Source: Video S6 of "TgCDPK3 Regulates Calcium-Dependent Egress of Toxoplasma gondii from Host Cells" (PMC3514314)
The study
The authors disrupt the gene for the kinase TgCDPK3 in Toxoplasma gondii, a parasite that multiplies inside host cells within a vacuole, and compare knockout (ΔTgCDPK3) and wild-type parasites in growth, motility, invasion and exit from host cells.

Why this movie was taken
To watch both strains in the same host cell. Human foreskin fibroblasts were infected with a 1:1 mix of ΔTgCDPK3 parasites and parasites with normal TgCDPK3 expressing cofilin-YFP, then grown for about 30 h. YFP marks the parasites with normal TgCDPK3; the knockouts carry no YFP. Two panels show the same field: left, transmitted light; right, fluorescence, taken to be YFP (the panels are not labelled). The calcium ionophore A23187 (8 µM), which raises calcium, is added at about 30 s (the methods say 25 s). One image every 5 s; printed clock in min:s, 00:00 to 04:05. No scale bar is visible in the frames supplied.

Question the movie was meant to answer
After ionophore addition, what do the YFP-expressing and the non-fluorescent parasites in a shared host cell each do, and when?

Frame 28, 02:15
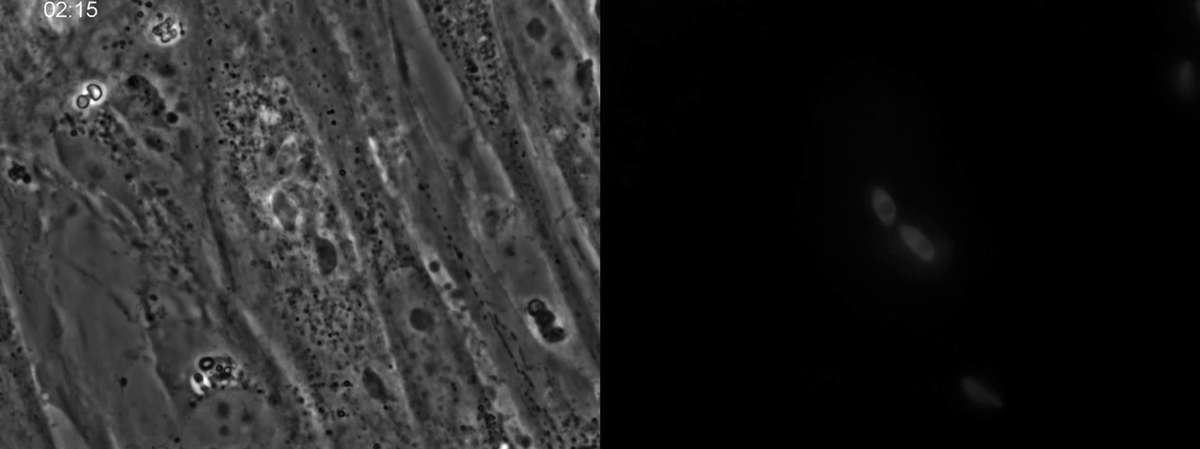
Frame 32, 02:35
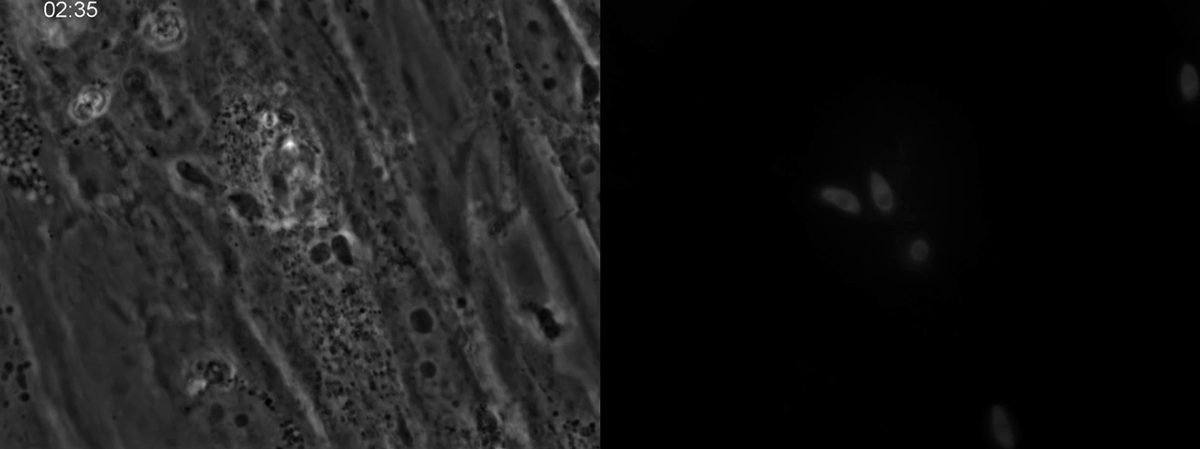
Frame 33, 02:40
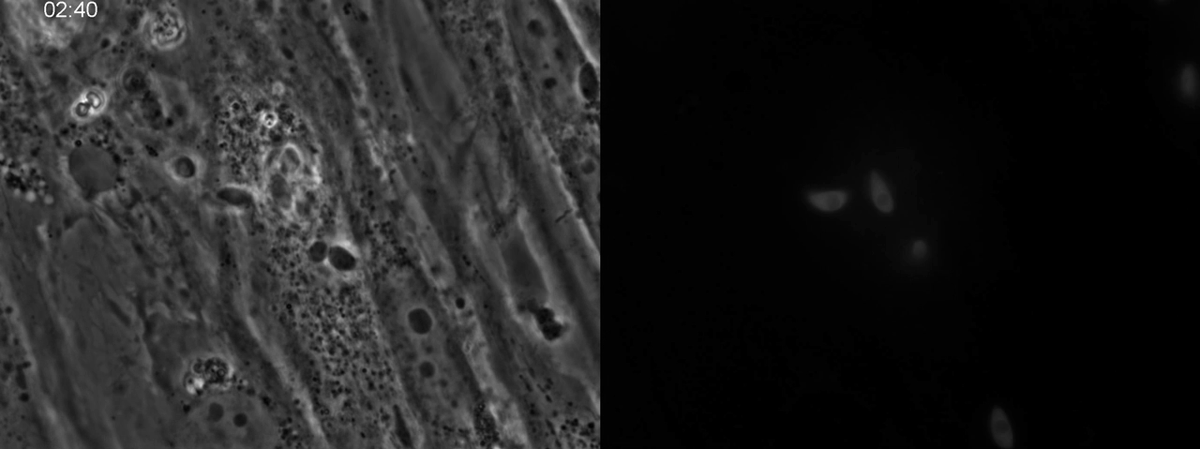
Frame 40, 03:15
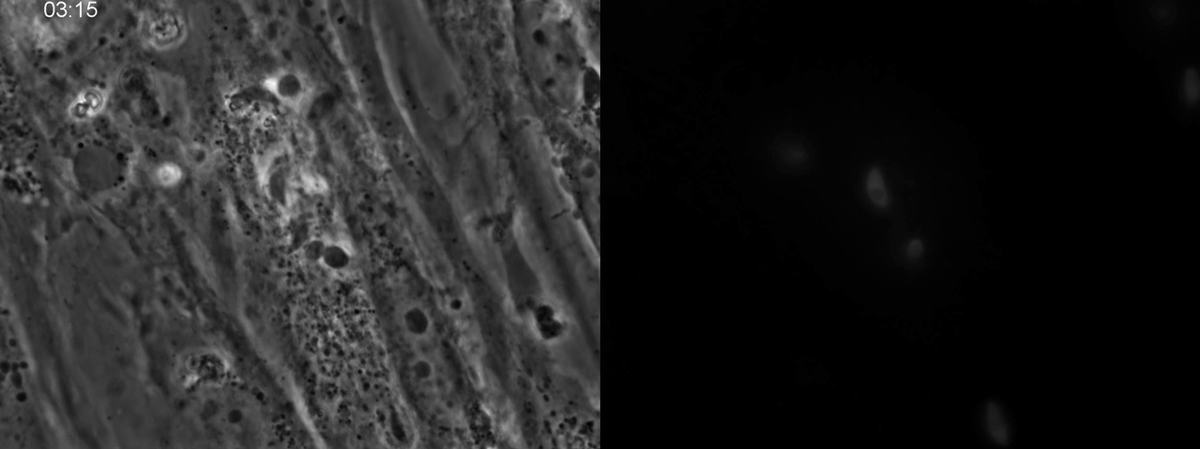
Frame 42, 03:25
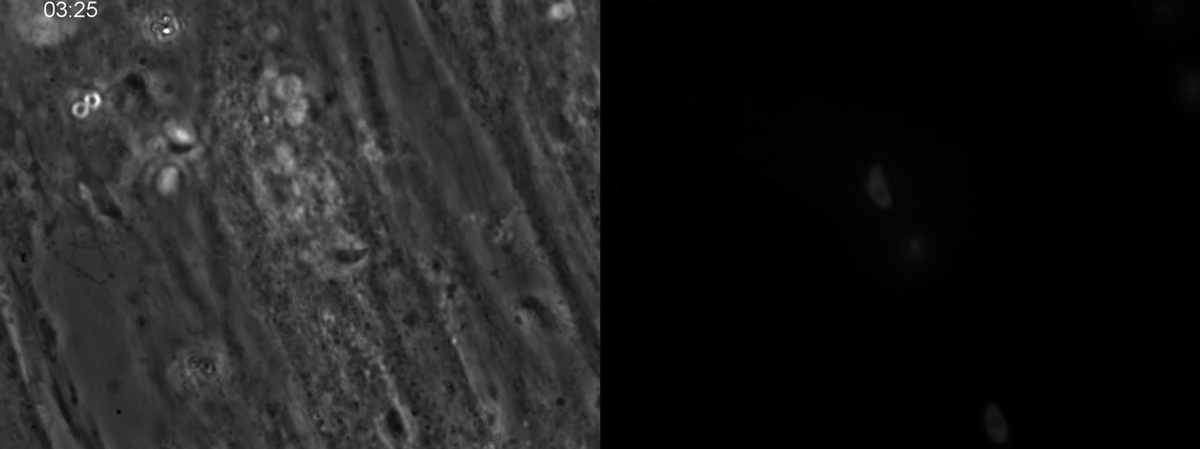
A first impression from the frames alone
Presumed knockouts leave soon after the YFP parasites break open the shared host. Seen: the YFP rosette breaks up at 02:05-02:15 and the host brightens from 02:10. A non-fluorescent parasite is moving by 02:25, and more emerge from 02:50 to 03:15. From earlier notes, TgCDPK3 mutants alone begin to leave only 3-4 min after ionophore, and the authors' Video S3 knockouts stay packed. Inference: damage done by the YFP parasites (torn membranes, escape of host potassium, or secreted lytic protein) may have bypassed the need for TgCDPK3 in a non-cell-autonomous way. If so, this mixed-infection design understates the mutant delay. The order is clear but the cause is not, and this is one host cell.

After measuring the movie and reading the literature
Normal parasites' exit frees their stuck mutant neighbours
In the one filmed cell holding both normal and kinase-lacking Toxoplasma, non-fluorescent parasites (presumed mutants) began to leave about 15-20 seconds after the normal ones broke out, which the authors already report.

What is missing comes first: the cause was not tested in this movie. There is one mixed host cell, no leak marker, no potassium control and no same-dish comparison.

Toxoplasma lacking TgCDPK3 normally stays put when ionophore is added. Here two YFP-negative groups, presumed knockouts, share a fibroblast with a YFP rosette that has the kinase. The first reader saw the dark parasites leave soon after the YFP ones, and that order is real in 1 of 1 cell. One YFP parasite is outside its rosette at 1:50 and the rosette scatters at 2:05-2:10. The host brightens relative to its neighbour from 2:10. The first clear dark mover appears at 2:25, and at least five dark parasites have separated by 3:20. They carry little or no YFP, while most YFP parasites in the same frames are far brighter.

Some measurements go against easy reading. Pattern loss in the dark rosette (0.79 to 0.33 within 10 s) is not specific to exit, since packed knockout vacuoles also lose their pattern slowly. YFP parasites crossing the rosette add to the drop. Moving YFP parasites are sometimes displaced between channels. The number of dark parasites left inside cannot be counted.

None of the five other movies is a mixed infection. Two of two knockout-only movies without motility block stay packed for about 10 minutes, but one needs its label corrected: s005 matches the knockout panel of Figure 3F and s006 the wild-type panel. In s008, wild-type parasites permeabilize their vacuole even with motility blocked, so a secreted lytic factor is a possible route; its action on a neighbour's vacuole is not shown.

The finding is already in the source paper. The mix was designed to test whether wild type rescues the mutant. The text reports knockout gliding within 30 s of YFP egress and attributes it to rupture of the host. Figure 5A shows this same cell. Figure 5B-C supports a potassium effect: with ionophore, about 69% of permeabilized knockouts egress in low potassium and about 20% in high. That low-potassium value is still below wild type, so rescue there is partial.

The reader's bypass idea is therefore the authors' own. The added claim that the design understates the mutant delay fails, because delay was measured in single-strain infections (Figure 3D). All that is added is that YFP parasites lie over the dark groups as these come apart, which leaves contact-driven opening possible but untested. I score it low.

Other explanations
1) Mechanical opening of the dark vacuole by YFP parasites, as a contributor (about 0.25): for, YFP parasites overlie the dark groups at 2:10 and one stays; against, entry is unresolved in 2D. Untested.
2) PLP1 or another secreted lytic factor from the partners, as a contributor (about 0.4): for, Kafsack precedent quoted in the paper, and wild type opens its own vacuole without motility (s008; Fig. 4A); against, no marker here, and action on a neighbouring vacuole is not shown. These two are contributors within the best reading, not exclusive of it.
3) Chance early knockout egress, independent of partners (about 0.1): for, n = 1 and occasional motility at 5-10 min; against, under 2 min here, just after YFP break-up.
4) Dark movers are really YFP parasites through defocus or channel lag (about 0.04): lag does occur, but at least 5 dark parasites stay near background while still or over several frames.
5) Dark parasites are not knockouts (about 0.05): genotype rests on colour alone.
6) Passive displacement: possible in the first frames; does not explain parasites changing position for tens of seconds, though no motility type was scored.

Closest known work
Nearest, opened: PMC3514314, the source; same cell, same order, same explanation. Left as new: nothing beyond noting YFP parasites lying over the dark groups. PMC3510250 (passages read): TgCDPK3 mutants are delayed in ionophore egress and host permeabilization; no mixed-infection rescue in the passages read. PMC4636360 (passages): myosin A phosphorylation and start of motility; no co-infection hit. PMC7522308 (passages): PLP1 needed for vacuole and host lysis. Not opened, known only through the source: Kafsack et al. 2009 (PLP1 knockout rescued by wild-type co-infection), Moudy et al. 2001 (potassium loss triggers egress). PMC11630813 (abstract opening): paracrine rescue of MYR1 mutants, a different process.

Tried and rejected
Pattern match as an exit detector: not specific; s007 decays without egress, and s005 loses even its static control after about 6 min. Raw host brightness: replaced by a ratio, since illumination and focus jump. Repeated frames: none (minimum difference 4.1); no saturation (maximum YFP 118). The reader's 3-4 min for lone mutants was not found in passages read; this paper says 10 min or more, occasionally 5-10 min. 'The mixed design understates the mutant delay' is rejected: delay was measured in single-strain infections, and the mix was built to test rescue. My earlier statement that only some dark parasites leave is withdrawn, as those remaining cannot be counted.

